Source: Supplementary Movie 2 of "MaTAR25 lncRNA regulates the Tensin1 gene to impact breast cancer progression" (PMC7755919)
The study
The authors delete the region around the MaTAR25 transcription start site with CRISPR/Cas9 in 4T1 cells, a mouse triple-negative mammary carcinoma line, and compare knockout clones with control clones (Renilla luciferase guide RNA) in culture and in mice.

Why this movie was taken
It is one of two movies cited for the live-cell migration assay. Cells were seeded sparsely in six-well plates, cultured for 12 h, then imaged at 37 °C and 5% CO2 on a Zeiss AxioObserver every 5 min for 8 h. The file has 95 frames, which fits that schedule; no clock is printed. It is a single transmitted-light view in grey, with plain bands above and below. Coloured dots are not explained, but are probably cell positions from the CellTracker software, one colour per tracked cell. Scale bar 50 µm. The file's description is blank and no genotype is printed: by order it is probably a MaTAR25 knockout clone, with the control in Movie 1, but this is unsure.

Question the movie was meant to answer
How do the individual cells move over the imaging period, and how far do they travel?

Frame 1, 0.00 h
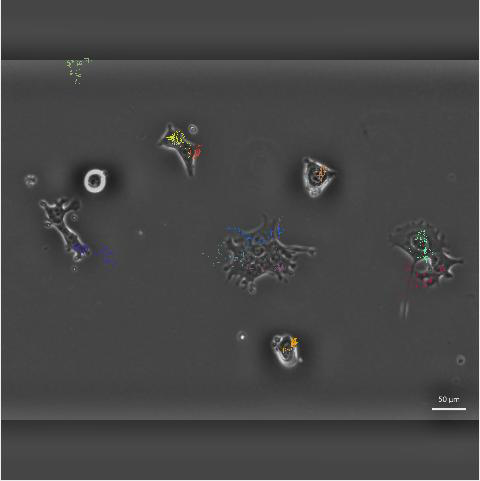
These are 4T1 cells, mouse triple-negative mammary carcinoma cells, seeded sparsely enough that each can crawl over the dish without being hemmed in by a full sheet. A crawling cell normally extends its front by actin polymerisation, anchors it through integrin adhesions, and pulls its rear forward by actomyosin contraction; it travels far only if front and rear stay polarised. The experiment asks whether loss of MaTAR25, a nuclear regulatory RNA, weakens this motility. This is probably a knockout clone, but the genotype is unconfirmed, and one field cannot settle the comparison.

After 12 h in culture, the cells are in mixed states of adhesion. One is round and ringed by a bright phase halo, so it is barely attached, perhaps preparing to divide or dying. Two others are compact and still thick, while the cell or pair above the centre is flatter, with tapering ends. The long form at the left is stretched between two lobed ends, about 100 µm apart, as if pulled both ways. The central and right-hand groups are well spread, with ruffled, protruding margins, and probably contain several cells in contact. The track dots already extend beyond some cells, so they probably show positions from the whole recording; their mostly compact clusters hint at short net travel, which later frames must test.

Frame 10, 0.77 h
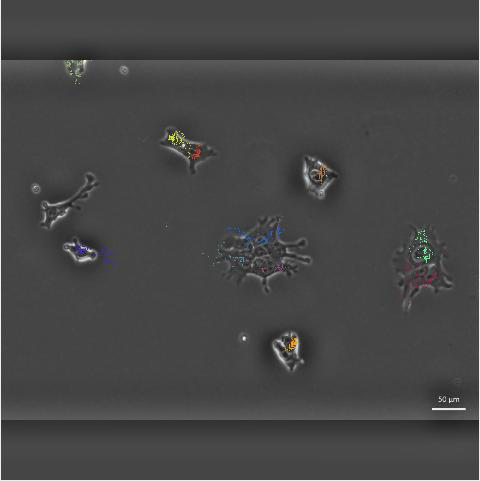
The long form at the left resolves into two separate bodies, so it was probably two cells joined by a thin bridge rather than one stretched cell. The upper one sends a narrow arm to the round cell by 0.26 h while the bridge thins; a thread still joins them at 0.60 h, has parted by 0.68 h, and the lower cell shortens into a compact form. Opposing actomyosin pull probably broke a lingering contact or a late post-division bridge, which the frames cannot distinguish.

The round cell distorts at the arm's tip at 0.34 h, then is gone by 0.43 h. It most likely detached, being weakly held; the arm stays thin, which argues against its being absorbed.

The pair above the centre pushes out a new front to the right and withdraws its long lower process, later growing a shorter one. The central group swaps protrusions with little displacement, so much of this activity is not yet becoming travel. A cell entering at the top edge, where dots already lay, confirms that the dots include later positions.

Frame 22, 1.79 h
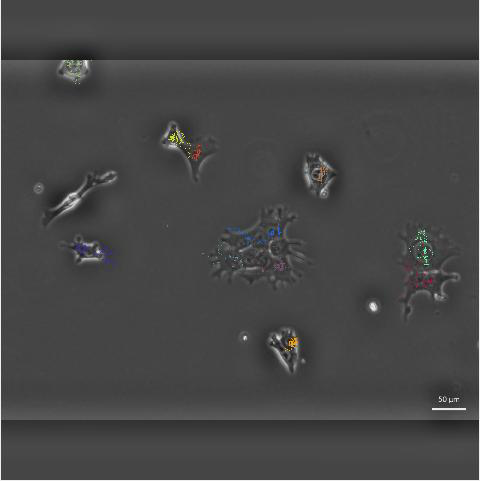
The upper left cell has polarised and is now turning protrusion into travel. Its narrow arm forks at the tip between about 1.28 and 1.62 h, then resolves into a single front. Meanwhile the thick cell body slides roughly 30 µm up the arm, leaving a tapered tail still anchored near its old position. Adhesions at the front are probably holding while actomyosin draws the body forward and the rear lags. This cell carries no track dots, so the plotted paths may omit one of the more directed movers.

Its former partner moves only about 10-15 µm, toward its later dots, trailing a thin process. Elsewhere, remodelling outpaces travel: in the pair, the left cell thickens while the right flattens, with a narrow neck between them. The central group trades long fingers for a broader, thinner fringe, and the lower right-hand cell's edge arches between anchored processes, a sign of tension. The two compact cells barely move, so being able to protrude is clearly not enough for net migration here.

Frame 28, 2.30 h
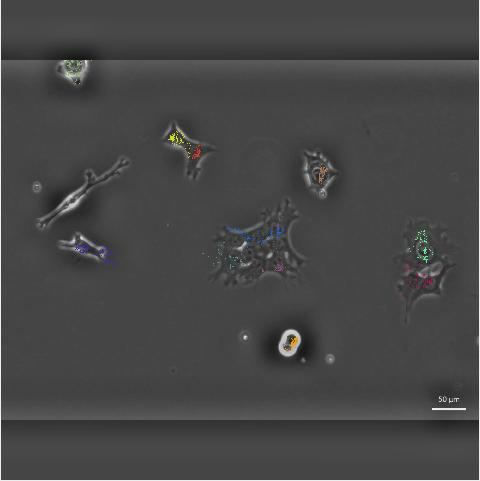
The lower compact cell is probably dividing. It shortens at 2.04 h, is fully rounded with a bright phase halo by 2.13 h, lengthens at 2.21 h and has a waist by 2.30 h. Mitotic cells give up most of their adhesions and stiffen their cortex, then an actomyosin ring pinches the midzone. Here rounding to waist takes only about 10-15 min, which is fast, and no chromosomes are visible, so detachment or death remains possible; two daughters respreading would settle it.

The upper left cell has stalled as a traveller, so my reading of sustained polarised travel was premature. Its body stays put while both ends extend, stretching it from about 125 to 160 µm, and a side branch sprouts mid-arm. Competing fronts are probably cancelling each other.

The central group loses its right-hand fingers, leaving a smooth concave edge between anchored processes by 2.04 h, consistent with contractile tension. The right-hand lower cell likewise withdraws its side processes, again with little displacement.

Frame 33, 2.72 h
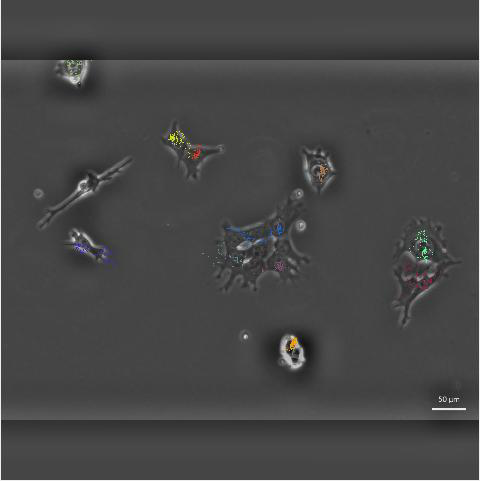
The lower compact cell is probably finishing division, though this is not proven. Its waist persists to 2.47 h, then the halves throw out lobes at 2.55-2.64 h and the halo thins by 2.72 h. Daughters often bleb while their cortex relaxes and adhesion returns, so this fits early respreading. Apoptotic blebbing would look similar, and two separate daughters are not yet visible.

The upper left cell travels again, so the stall I described was a pause. Mostly after 2.47 h, its thick body slides about 25-30 µm along the arm to the side branch, while the tail tip stays anchored. Extension followed by body translocation has now happened twice, suggesting that contraction lags behind protrusion.

Its former partner draws in its rear processes with little gain at the front. The pair's right cell extends a process about 10-15 µm, and the central group's lower edge becomes scalloped between fingers, yet neither shows comparable body movement.

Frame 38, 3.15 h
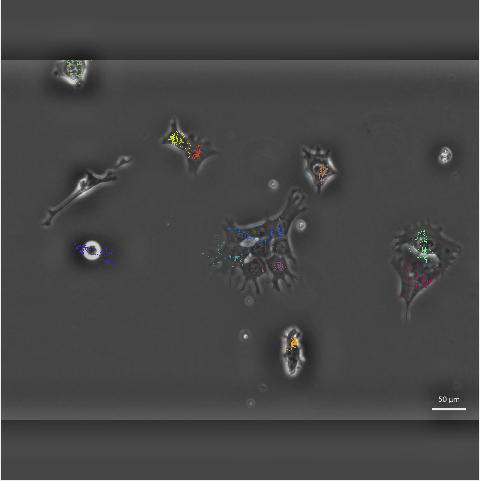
The upper left cell's former partner has given up its elongated shape. It is shorter and thicker at 2.98 h, then a sphere with a bright phase halo at 3.06 h, and still round at 3.15 h. Losing its adhesions this fast, after drawing in its processes, suggests entry into mitosis, though detachment or death could look the same. Dots on both sides suggest it was tracked before or after rounding.

The lower compact cell continues to lose its halo and lengthens to about 75 µm, as expected if it is readhering. Two separate daughters are still not clear, so division remains unproven.

The upper right compact cell is the exception to the shifting fronts elsewhere. It keeps one broad, scalloped edge facing away from the central group, now about 15 µm ahead of where that edge began, and its nucleus has followed while the tapered rear stays put. That is slow, but polarised.

The upper left cell's body has paused again. Its leading arm thins to a neck with a bulb at the tip while the segment behind thickens, and its tail shortens about 10 µm, so tension is probably pulling in both ends.

The pair's right cell withdraws its recent extension, and the central group replaces right-hand fingers with a smooth concave edge, while its upper process forks. Both still remodel more than they travel. The round cell touching the right-hand cells only at 2.98 h was probably drifting past.

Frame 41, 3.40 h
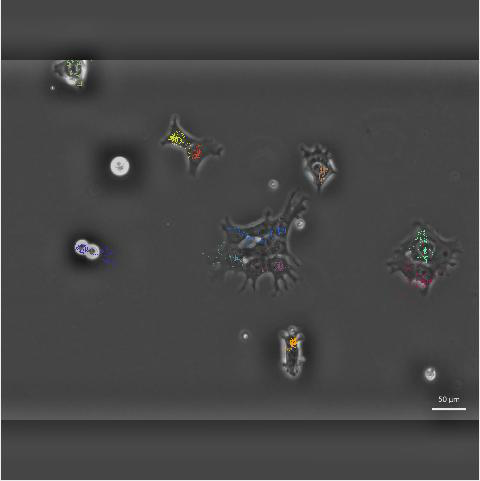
The former partner has almost certainly divided. It stays spherical to 3.32 h, then at 3.40 h becomes two equal, touching round bodies, as expected from actomyosin ring constriction. Rounding to cleavage takes about 20 min, and part of its displacement now comes from the daughters separating, not crawling. Dividing so soon makes a recent post-division bridge unlikely, so the link that broke early on was more probably a lingering contact.

The upper left cell abruptly loses its polarised form. Its body thickens by 3.23 h; its tail collapses by 3.32 h while the leading arm still holds; by 3.40 h it is a bright sphere roughly 50 µm away, near the arm's former tip. Its rear adhesions probably failed first, and contraction pulled it to its front anchor, although it may have detached and drifted. Mitotic entry is plausible; death is not excluded.

The right-hand lower cell steadily withdraws its long process, while the pair's right cell re-extends. The lower compact cell still shows no clear daughters.

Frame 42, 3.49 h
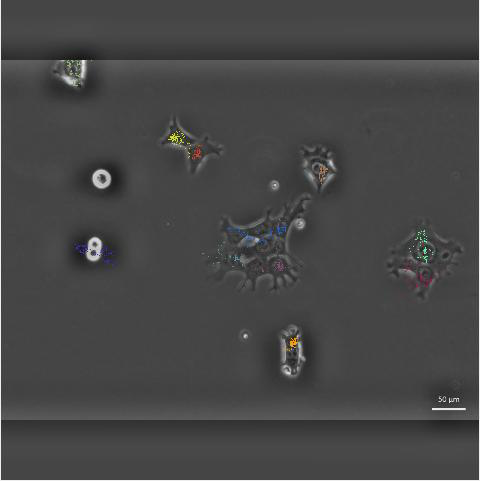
The two rounded cells on the left are now being moved rather than crawling, because rounding has left them weakly held. The upper sphere shifts about 30 µm in 5 min with no protrusion or tail, roughly back toward where its body had been. This weakens my idea that contraction pulled it to its front anchor; drift probably contributed to that jump too. It may hang on a thin tether too fine to see. It has not cleaved, so mitosis and detachment both remain possible.

The former partner's daughters stay joined but swing from an oblique to a nearly upright axis, with their midpoint moving about 12 µm. This fits a pair turning on few remaining adhesions, and its scattered track therefore includes passive movement. The two bodies shift in different directions while the spread cells stay in place, so the whole field has not shifted.

The spread cells only remodel: the right-hand lower cell re-extends its tip slightly. The lower compact cell still shows no clear daughters.

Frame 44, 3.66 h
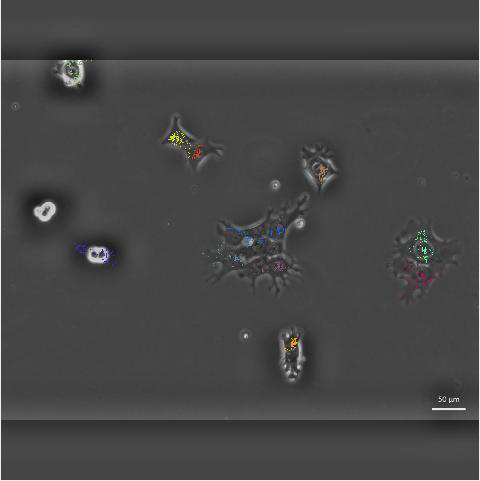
The upper rounded cell is now clearly being carried. It shifts only about 10 µm by 3.57 h, then roughly 90 µm in the next 5 min, far too fast for crawling and with no front or tail, so its adhesions have almost certainly failed. A small body appears near it only at 3.57 h, consistent with material drifting in the medium, and a long tether now seems unlikely. The cell has also gained an unequal side lobe; its timing, about 15 min after rounding, allows the start of cleavage, but a bleb or dying cell is equally possible.

The former partner's daughters turn again, from upright through oblique to nearly horizontal, yet their midpoint moves only about 10 µm. They probably still hold to the dish weakly, and to each other, and have not begun to spread.

The top-edge cell withdraws its lower corner and thickens, possibly an early rounding. The right-hand lower cell loses side processes while its lower edge shifts sideways: reshaping, with little travel.

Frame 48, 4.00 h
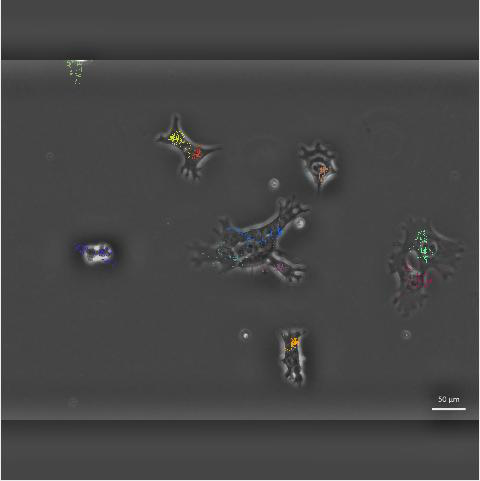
The upper rounded cell has lost its hold on the dish: it is gone from the field by 3.74 h, one frame after its long jump, so detachment is now the best reading and its fate stays unknown. The top-edge cell also withdraws its side process and becomes smooth and bright by 3.74 h. Its lower margin recedes about 35 µm, mostly by 3.83 h, until only a rim shows. Rounding plus displacement explains this, but mitosis cannot be told from loosening.

The former partner's daughters are starting to readhere. Their axis settles, and from 3.83 h their halo dims and their outline becomes lobed, about 25 min after cleavage, as expected when cortical tension relaxes.

The spread cells change their fronts more than their positions. The pair's lower process fans into fingers, and the right-hand lower cell extends about 20 µm. In the central group, the upper process broadens, while the lower right cell abruptly loses its fringe after 3.91 h and narrows into an arm, probably by contraction. The lower compact cell flattens further, still without clear daughters.

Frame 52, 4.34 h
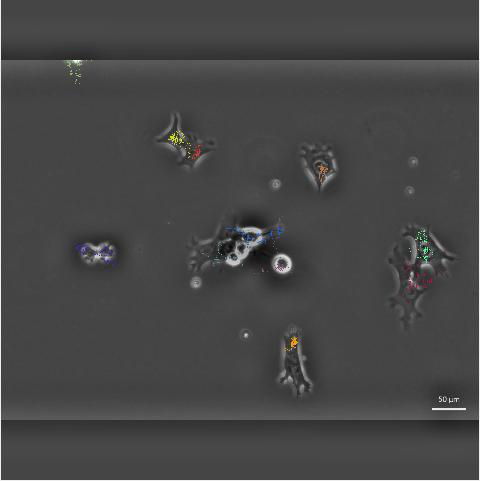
The central group is breaking its mechanical links. By 4.09 h the lower right cell has parted from its neighbours, and the group's lower edge has thickened into a bright, rounded margin, as expected if contraction overcame a weak contact and both sides recoiled. The upper process narrows but holds until 4.26 h, then by 4.34 h pulls back roughly 60 µm into thick, rounded bodies. The freed cell becomes a haloed sphere in the same step, while the left-hand cell stays spread. Mitosis could explain the sphere, but such near-simultaneous change in neighbours also suits adhesion failure under tension. The retraction may register as cell displacement without being crawling.

The former partner's daughters continue to lose their halo but remain joined. The lower compact cell lengthens about 15 µm, its end splaying into two feet; two hours after rounding it still shows no clear daughters, so my division reading is weaker. The right-hand upper cell narrows as the lower one extends, and the pair withdraws its lower fingers.

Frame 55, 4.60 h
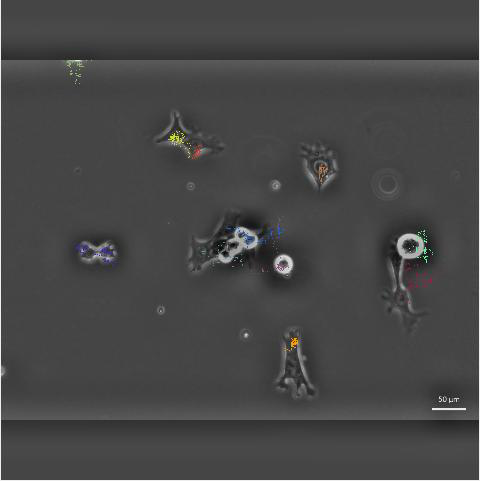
The right-hand upper cell has switched from spreading to rounding, probably entering mitosis. Between 4.34 and 4.43 h it withdraws its right-hand processes into a haloed oval, and by 4.60 h it is a sphere that has kept its place for about 10 min. That favours mitosis over detachment, though cleavage is still needed as proof. Its centre shifts about 20 µm toward its left side, so some of its tracked displacement comes from retraction, not crawling.

Its lower neighbour seems to be polarising in response to the lost neighbour or its own tension: its body moves about 20-25 µm away while the part still touching the sphere narrows to a neck.

The central sphere stays put uncleaved, about 15 min after rounding, so it is still either mitotic or loosened. The upper rounded body in that group draws in its right-hand process, while the spread left-hand cell extends upward. The former partner's daughters now show a sharper waist, but remain joined. The pair's right cell lengthens about 10-15 µm. The lower compact cell splays its feet, without daughters.

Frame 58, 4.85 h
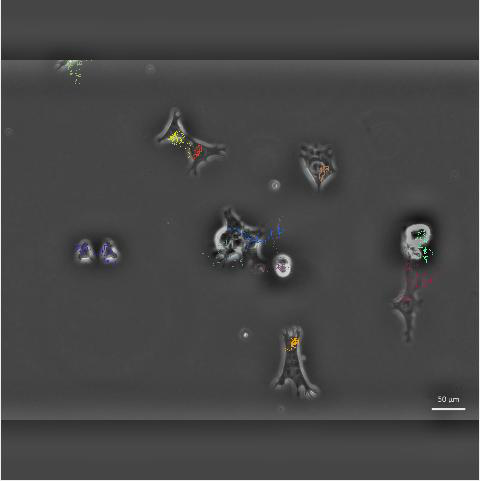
The former partner has completed its division as far as this contrast can show. Its daughters are still joined at 4.68 h, but by 4.85 h they are two compact bodies with a clear gap, about 85 min after cleavage. A bridge too fine to see may remain.

The central sphere is probably dividing as well. It lengthens into a capsule by 4.68 h, about 20 min after rounding, and holds two dark compartments end to end by 4.85 h. That course resembles the former partner's approach to cleavage and favours mitosis over loosening, although a full furrow is not yet clear.

The right-hand upper cell may be cleaving. It is a sphere until 4.68 h, then a large body with a smaller, lobed one below. The halves are unequal, so blebbing, or a recoiled piece of the lower neighbour's arm, is also possible. That neighbour's neck thins to a faint strand while its body moves another 15 µm or so away and extends a tapered process ahead.

The spread left-hand cell of the central group pulls in about 40 µm by 4.68 h into a haloed mass, probably by contraction, while the upper right body then flattens.

The top-edge cell extends a process back into view, so its rounding was not lasting detachment. The pair's right cell sends out a new lower process with little body movement.

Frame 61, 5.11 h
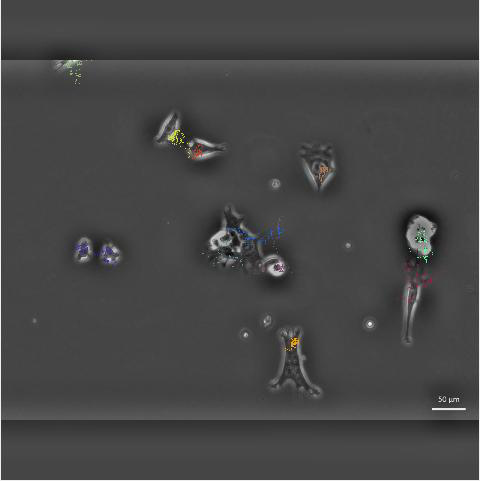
The pair above the centre is being pulled in from both sides of its narrow waist. At 4.94 h the two cells still face each other with broad corners. By 5.11 h the left cell has drawn its corner back, and the right cell has lost its new lower process and become a thicker spindle. Dots hide the narrow strip between them, so loss of contact cannot be claimed; contraction is probably loading both this link and the cells' grip on the dish. Neither cell is crawling away.

The central sphere probably finishes cleaving. At 4.94 h the capsule has become a round body and a crescent wrapped around its side toward the group, the pattern expected if one daughter flattens before the other. The whole figure moves about 10 µm toward the group. A bleb or a neighbour's edge could still give the crescent.

The right-hand upper cell is blebbing: round protrusions top it at 4.94 h, then merge into a broad, irregular mass by 5.11 h. My cleavage reading is therefore weaker. Disturbed mitosis and early death both fit. Its lower neighbour draws in its side processes and narrows around a fixed tip, while its thicker part shifts back toward the blebbing cell, so its earlier directed travel has stopped.

The former partner's daughters barely move, still poorly spread.

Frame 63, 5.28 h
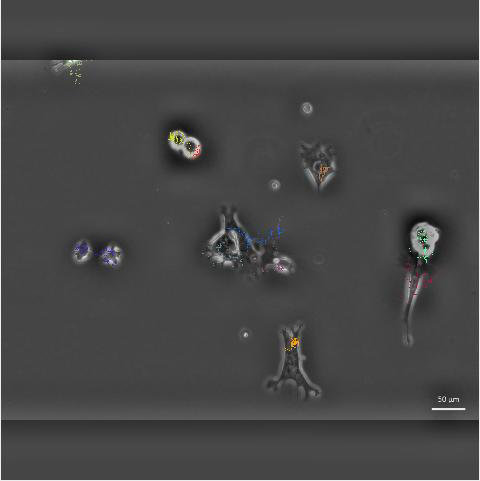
The pair above the centre has lost its spread shape, and the manner of its collapse shows that the two cells were still linked. The right cell goes first: by 5.19 h its outer tip has let go and it is a teardrop drawn toward its neighbour. By 5.28 h both cells are haloed spheres pressed together, each having moved about 15-20 µm inward. A residual adhesion or thin bridge probably held while their grip on the dish failed. In other cells, partial loss of adhesion is enough to trigger actomyosin-driven rounding outside mitosis (PMC10165398). Sister cells entering mitosis nearly together could look the same. Either way, this displacement is not crawling.

The central sphere's probable daughters do the opposite: the round body flattens and loses most of its halo by 5.19 h, then remains irregular, with small round bodies toward its group. This fits readhesion about 15-20 min after the likely cleavage, although two separate daughter outlines cannot be traced among the neighbours. The group's thick body also flattens.

The right-hand blebbing cell compacts, still lobed, while its neighbour's upper end again reaches it.

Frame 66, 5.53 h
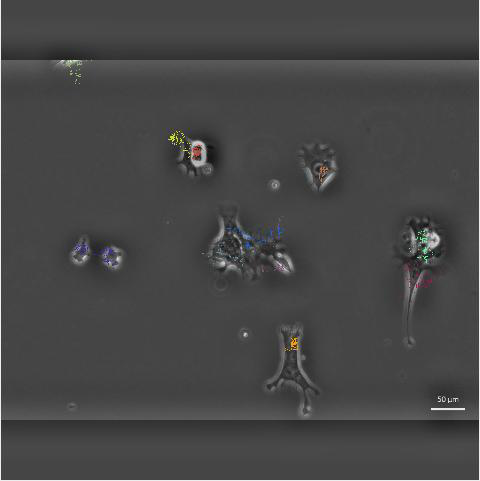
The pair above the centre splits in behaviour. The left cell stays round for barely one frame: by 5.36 h it has flattened beside and partly beneath its neighbour, then extends a lower edge that is lobed by 5.53 h. So brief a rounding suggests contraction or a short loss of grip, which weakens the idea that both cells were entering mitosis. The right cell stays spherical until 5.45 h, then elongates into a capsule; the timing allows anaphase, but there is no furrow. One round body at its lower end is probably drifting material that has just reached it.

The right-hand blebbing cell is readhering, which argues against early death. Its halo breaks up from 5.36 h, and by 5.53 h a ruffled skirt surrounds two thick masses, perhaps daughters, about an hour after rounding.

What remains of the central group's former sphere flattens into a spindle beside its neighbours, as a respreading daughter would; its sister is probably lost to view among them. The lower compact cell extends one foot about 25 µm while its body stays put, and one of the former partner's daughters begins a short process.

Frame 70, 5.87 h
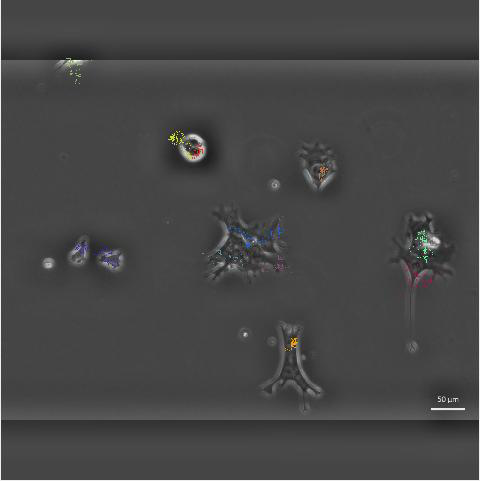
The pair above the centre goes through another cycle of spreading and collapse. The right cell's capsule becomes waisted at 5.62 h, about 20 min after it rounded, the same course as the former partner's cleavage, so division of this cell is plausible. By 5.70 h the pair is spread, with tapered processes on both sides. By 5.87 h it has become one haloed body about 40 µm across with more than one dark compartment inside. That suggests several cells pressed or stacked together, pulled in by cortical contraction as their grip failed; fusion cannot be judged here. Mitosis of one cell does not explain this second, joint collapse. A haloed figure-eight body lies nearby only at 5.70 h. It is probably a drifting dividing cell, but could be the right cell cleaved and detached, leaving its partner behind.

The central group instead readheres: its lower right spindle flattens, and fingers fan out around the group. The right-hand formerly blebbing cell broadens its skirt, while its lower neighbour shifts mass toward it, thinning its arm to a thread anchored at a bulb. The lower compact cell thins its long foot as the side feet extend. Again, remodelling exceeds travel.

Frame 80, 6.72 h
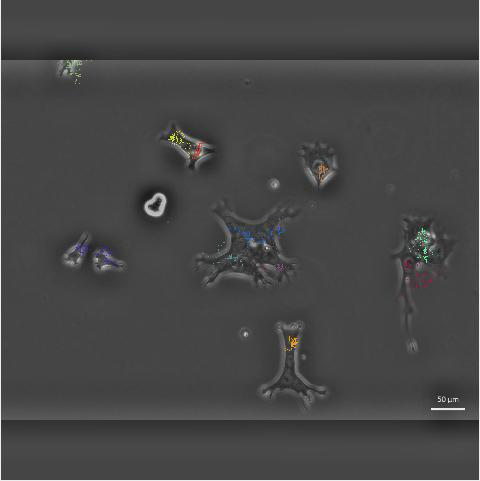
The pair above the centre readheres after its collapse, which favours a temporary loss of grip over mitosis. By 6.04 h it has processes at both ends, but one thick, haloed mass persists between them until about 6.55 h, when a lower process forms and the mass flattens. No furrow appears, and I still cannot tell one cell from two. The pair has respread over its old position, with little net travel. The heart-shaped, haloed body below it at 6.72 h is probably a loose cell drifting in.

The right-hand lower neighbour reuses its old adhesion site. Its thread fades by 6.30 h but the bulb stays put; a thicker process then regrows and reaches the bulb by 6.72 h, probably by refilling a persistent retraction fibre.

The central group swaps fingers for corner arms, the upper right one lengthening about 35 µm, with taut concave edges between. Its balanced pull widens it rather than moving it. The former partner's daughters polarise slightly, still apart.

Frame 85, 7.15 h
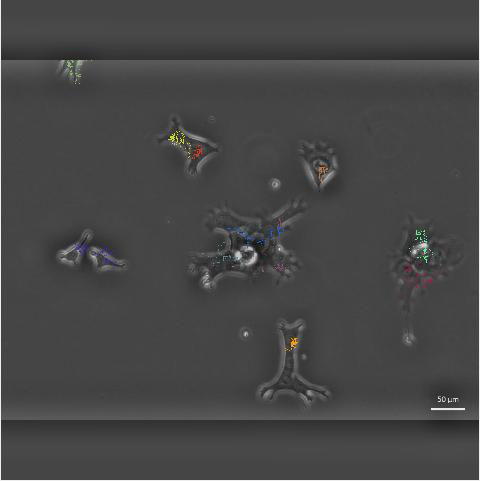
The central group's interior is loosening while its outer anchors mostly hold. From 6.98 h a notch opens on its left between the upper and lower left cells, and by 7.15 h it cuts in deeply, so contraction has probably pulled apart a weak contact. Over the same steps a thick, haloed round body about 30 µm across appears at their junction, abruptly by 7.06 h. A cell rounding for mitosis, a contracted cell body or a loose cell settling on top all fit. The lower left foot turns bright and lobed by 7.15 h, suggesting its grip is failing.

The right-hand upper cell also gathers a thick mass above its thin skirt, while the lower neighbour's arm thins and its tip draws in about 10 µm.

The heart-shaped body is gone by 6.81 h, confirming it was loose. The pair extends its lower process and flattens into a three-cornered shape, still over its old site. The former partner's daughters spread further and now nearly touch, with little travel.

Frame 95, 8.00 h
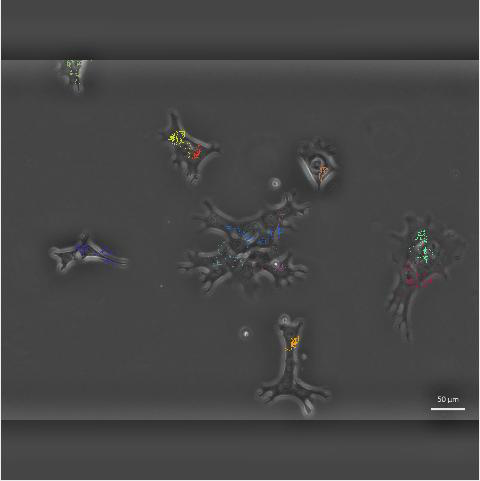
The cells end the recording mostly readhered and still reshaping more than travelling. In the central group, the thick round body becomes two touching rounded bodies by 7.32 h, about 15 min after it appeared, so cleavage is now my favoured reading. From 7.40 h the left body breaks into low ridges and the right one dims to a faint ring in the same place, lost by about 7.83 h, as expected of daughters respreading within the group. A bright sphere about 26 µm wide lies beside the right body only at 7.57 h while that body is still visible, so it is probably a loose cell; a similar one passes the lower compact cell at 7.83 h. The lower left foot fans into fingers, so my reading that its grip was failing was wrong.

The right-hand lower cell replaces its thin arm and bulb with several broader fingers from about 7.74 h, while its neighbour's thick mass flattens. The former partner's daughters regain contact. The lower compact cell lengthens one foot about 15 µm without moving its body.

Over 8 h, most tracks stay local, and some displacement came from division, recoil and drift. Active protrusion without sustained polarity would fit reduced motility, but only the control comparison can attribute this to MaTAR25.

